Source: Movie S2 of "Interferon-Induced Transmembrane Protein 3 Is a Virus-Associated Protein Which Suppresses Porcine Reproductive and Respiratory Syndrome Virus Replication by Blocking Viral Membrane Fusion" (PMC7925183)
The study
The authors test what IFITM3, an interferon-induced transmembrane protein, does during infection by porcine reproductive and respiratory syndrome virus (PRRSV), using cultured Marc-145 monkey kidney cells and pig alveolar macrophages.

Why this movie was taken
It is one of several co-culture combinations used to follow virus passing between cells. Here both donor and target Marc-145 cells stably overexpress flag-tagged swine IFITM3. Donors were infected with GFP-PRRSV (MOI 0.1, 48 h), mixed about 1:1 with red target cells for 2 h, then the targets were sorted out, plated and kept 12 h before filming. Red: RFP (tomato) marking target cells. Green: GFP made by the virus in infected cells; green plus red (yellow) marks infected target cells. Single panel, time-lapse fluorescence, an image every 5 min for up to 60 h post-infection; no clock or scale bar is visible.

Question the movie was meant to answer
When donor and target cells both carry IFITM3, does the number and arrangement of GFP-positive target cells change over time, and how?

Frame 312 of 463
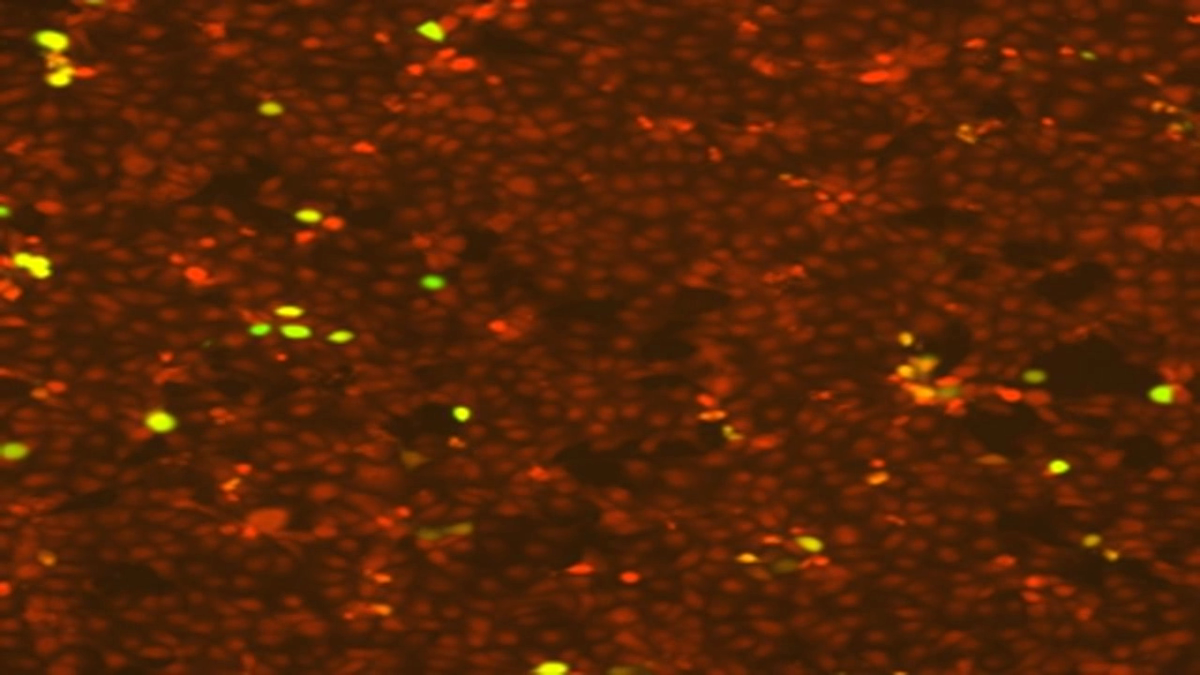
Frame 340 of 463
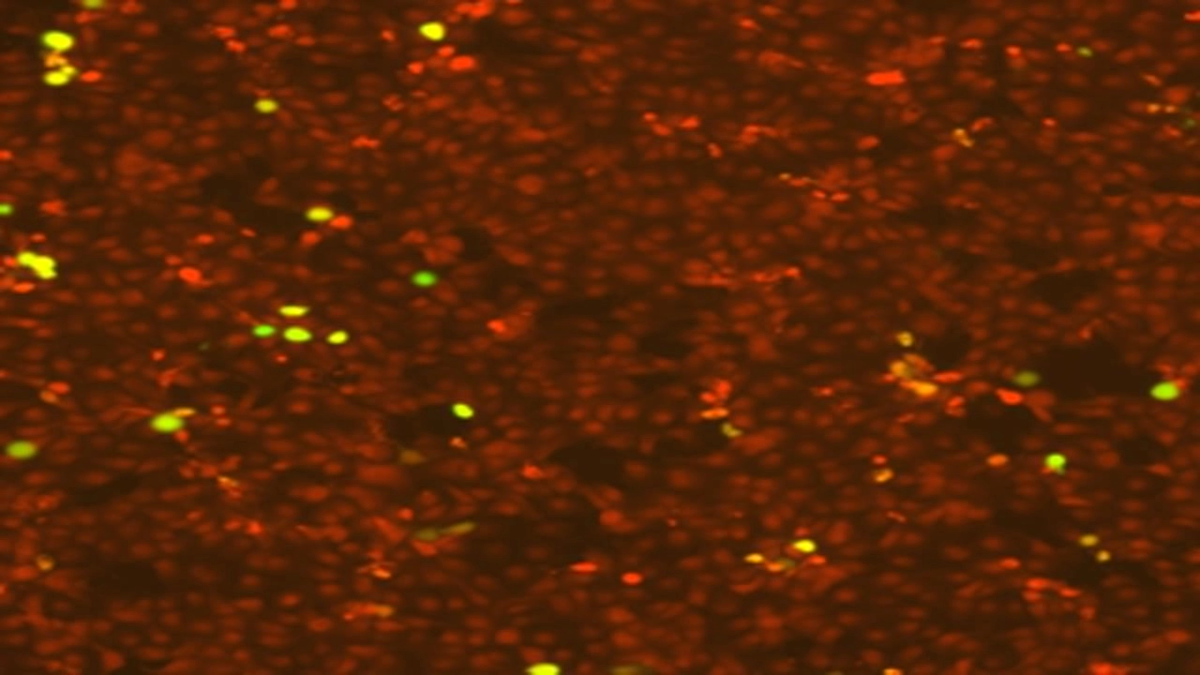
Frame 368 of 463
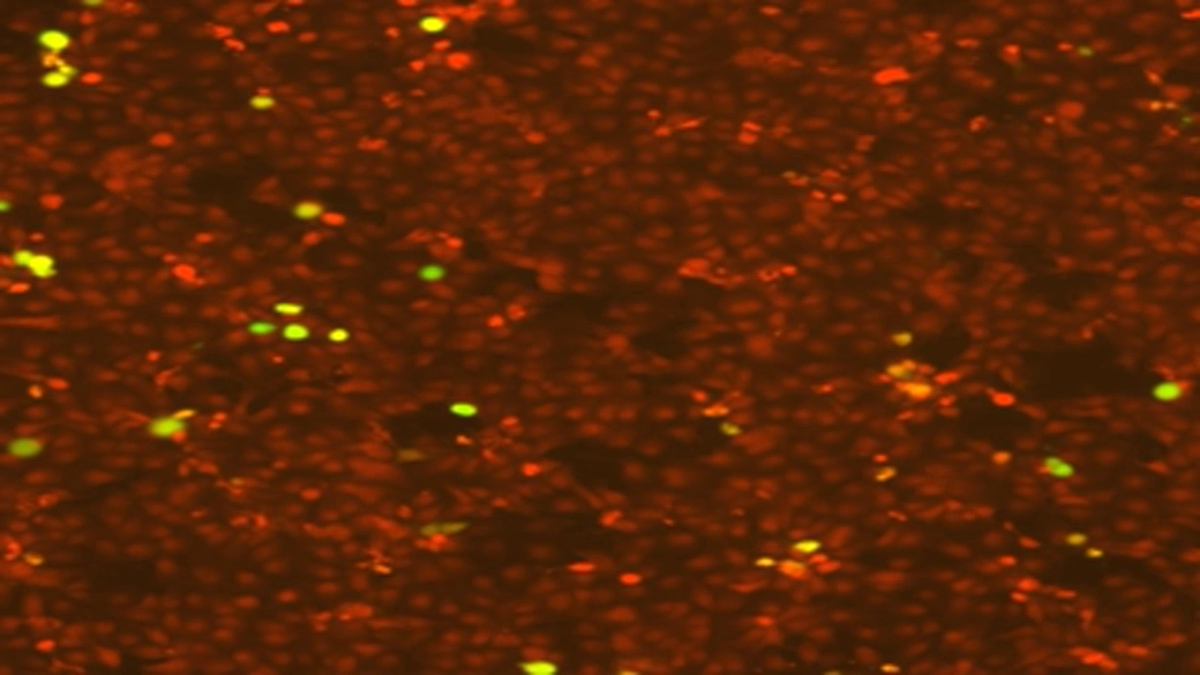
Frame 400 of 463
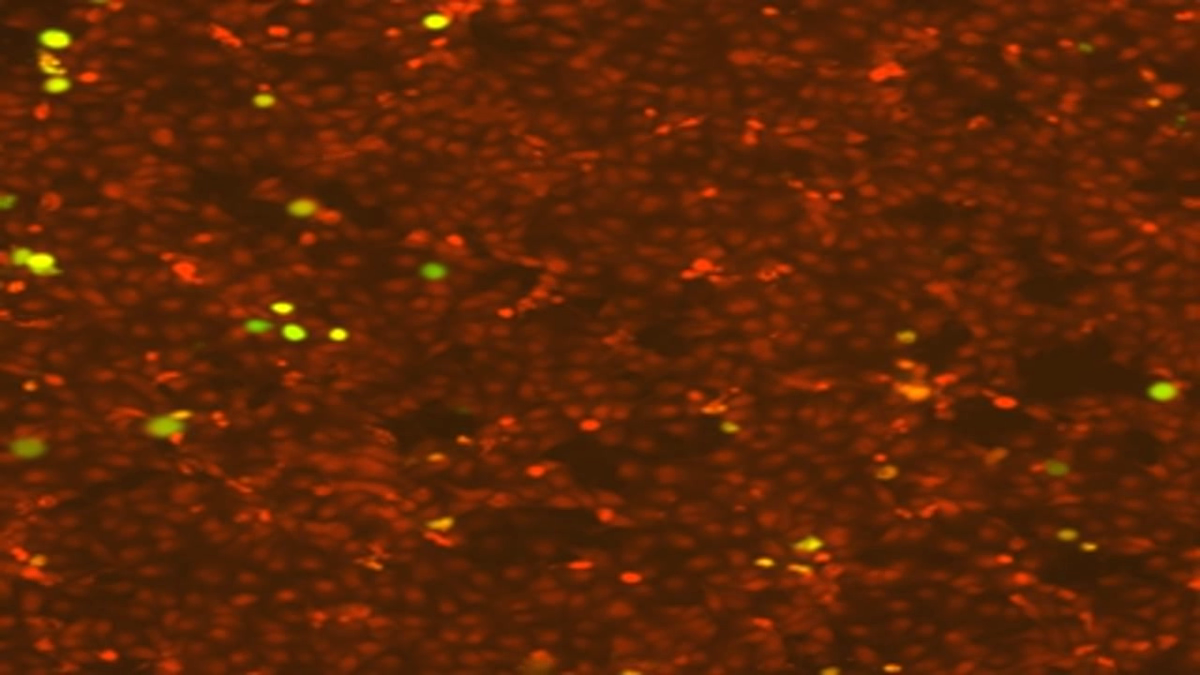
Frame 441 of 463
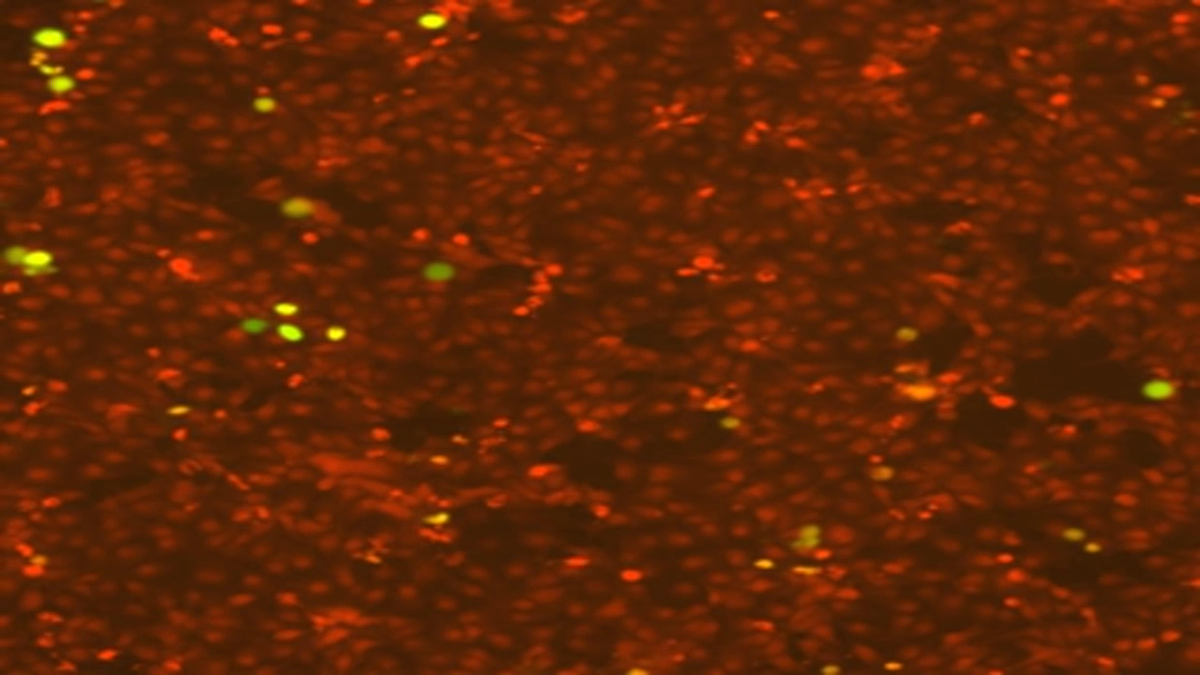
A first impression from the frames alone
Swelling before loss takes hours. Frames: these compact cells become gradually larger and paler over tens of frames, several hours each. Earlier notes found total GFP nearly constant in the measured cases. The border cell broadens until about frame 400 and then fades by frame 423; the big cell keeps broadening to frame 423 and is gone by 436. Established: terminal swelling in pyroptosis or necroptosis usually takes minutes to an hour or so. Inference: slow swelling with retained cytosolic protein suggests gradual failure of ion or volume control in a cell whose membrane still holds GFP, or slow lifting out of focus. It could be a late PRRSV death state distinct from classic apoptosis.

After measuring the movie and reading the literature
Infected cells enlarge for hours before emptying
In one movie, four cleanly measured virus-infected cells slowly widened to 1.4 to 2.8 times their outline area while keeping most of their green protein, and three of the four then lost it, in from about 4 to about 25 frames.

Do infected cells that grow larger and paler late in the movie really widen, or only drift out of focus? What cannot be tested comes first: there is no z-stack, no membrane dye, no phase image and no inhibitor. Volume, rupture and cause are inferred.

What is seen holds: 4 of 4 named cells enlarge and pale, though the big one is confounded by a bright neighbour. In the cleanest, the isolated green cell, area rises from 117 to 264 px (f304-449) and 323 px by f462 while integrated green stays at 33.0k, SD 1.0k. Intensity falls as area rises, slope -0.96, so it pales by dilution. Blurring it by computer to about the same area raised edge/radius to 0.43; the real cell showed 0.21. Defocus alone is excluded for this cell. The border cell, the greenest cell and one further cell (H) also widen without edge/radius rising, keeping 87-96% of their green. Three near neighbours do not widen. Flattening rather than swelling remains possible.

The claim must stay narrow. Of 16 hand-picked cells fitted here, 10 lost GFP. Three of these (A, C, H) show clean enlargement first; six enlarge but with saturation, softening edges, a neighbour or the image border in the way; one enlarges and shrinks again. The isolated cell had not emptied by the end, contrary to the first reader. Nor is loss always quick: about four frames in the greenest cell and eight in the big one, but about 25 in the border cell and at least 18 in H. Swelling spans about 25-120 frames, nominally 2-10 h, but the file has no clock and its frame count does not match the stated duration.

Movie S1, without added IFITM3, shows the same look in one cell of six fitted. Its edge softens as defocus would make it, so this is a lead and not a proof, and a role of IFITM3 is undecided.

Best explanation, about 65%: slow terminal swelling with most GFP held, then release. PRRSV activates apoptosis late in these cells, and virus-induced apoptosis can pass into ballooning secondary necrosis (the nearest paper opened). Swelling before NINJ1-dependent release is known, as is ballooning with protein retained when NINJ1 is blocked. Lowered GSDME and CASP4 transcripts in PRRSV-infected MARC-145 cells would fit delayed release; that link is untested.

The paper's read passages, Fig. 10 and the supplement treat the movie only as virus spread. What is left as new is single-cell timing in a few cells of one field, not a new death state.

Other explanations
1. Lifting out of focus: under 5% as sole cause in D (simulation); unlikely in A, C, H by edge/radius, not simulated; open in B, F and the S1 cell.
2. Flattening or re-spreading at constant volume: about 25%. Same area, dilution and sharp edge. Against: smooth round outline without processes, D aspect 0.83-0.87 until about f455, then 0.75, which goes the other way. Dome-versus-disc fit gave no answer.
3. Bleaching, display or saturation: under 5% for A, C, D, H since neighbours are steady; real for the apparent totals in E, F, G and S1.
4. Fast pyroptosis or necroptosis as the whole event: disfavoured by the long swelling phase; may execute release. Not testable.
5. Detachment as the end of signal: about 15%. B and C fade in place without a shift, but leaving the focal plane is not excluded.
6. IFITM3-specific effect: undecided, because the S1 repeat is ambiguous.

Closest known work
Nearest opened: PMC5216131 (passages), VSV- or etoposide-induced apoptosis passing into ballooning secondary necrosis by caspase-3 cleavage of DFNA5/GSDME. Same: infected cells balloon, then release contents. Different: macrophages and 293T, other virus, the etoposide time-lapse lasts about 2.5 h, mechanism tested.
Nearest in the same cells, opened: PMC4911139 (passages), PRRSV activates apoptosis late in MARC-145; no slow swelling in the passages read. PMC12815753 (passages), transcripts suggest restrained lytic death in PRRSV-infected MARC-145 (GSDME and CASP4 down); no morphology.
Also opened: PMC10657445, swelling activates NINJ1; PMC9754625, NINJ1 block or glycine keeps dead cells ballooned with LDH inside; PMC8310316, live cytopathic-effect imaging, no swelling passage found.
Not opened, abstract only: PMC11331664 (PRRSV ferroptosis), PMC10987646 (ferroptosis and NINJ1).
Left as new: single-cell timing of slow enlargement with GFP retained in a few PRRSV-infected MARC-145 cells.

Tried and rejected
Defocus as cause: rejected for D by simulation. Sphere-versus-disc profile: inconclusive, exponent depends on assumed blur. Automatic survey of 56 tracks: merges neighbours and swaps identities, so no swelling rate per death is given; several tracks ended with no area increase by this crude measure, for example (1178,109) and (1158,101), and these were not refitted. Claim that added IFITM3 is not needed: withdrawn, since the S1 cell's edge softens as blur would. Claim of uniformly abrupt release: withdrawn (A and H are slow). Crops in checks missed or clipped their target and were not used. First fit script ran out of memory.

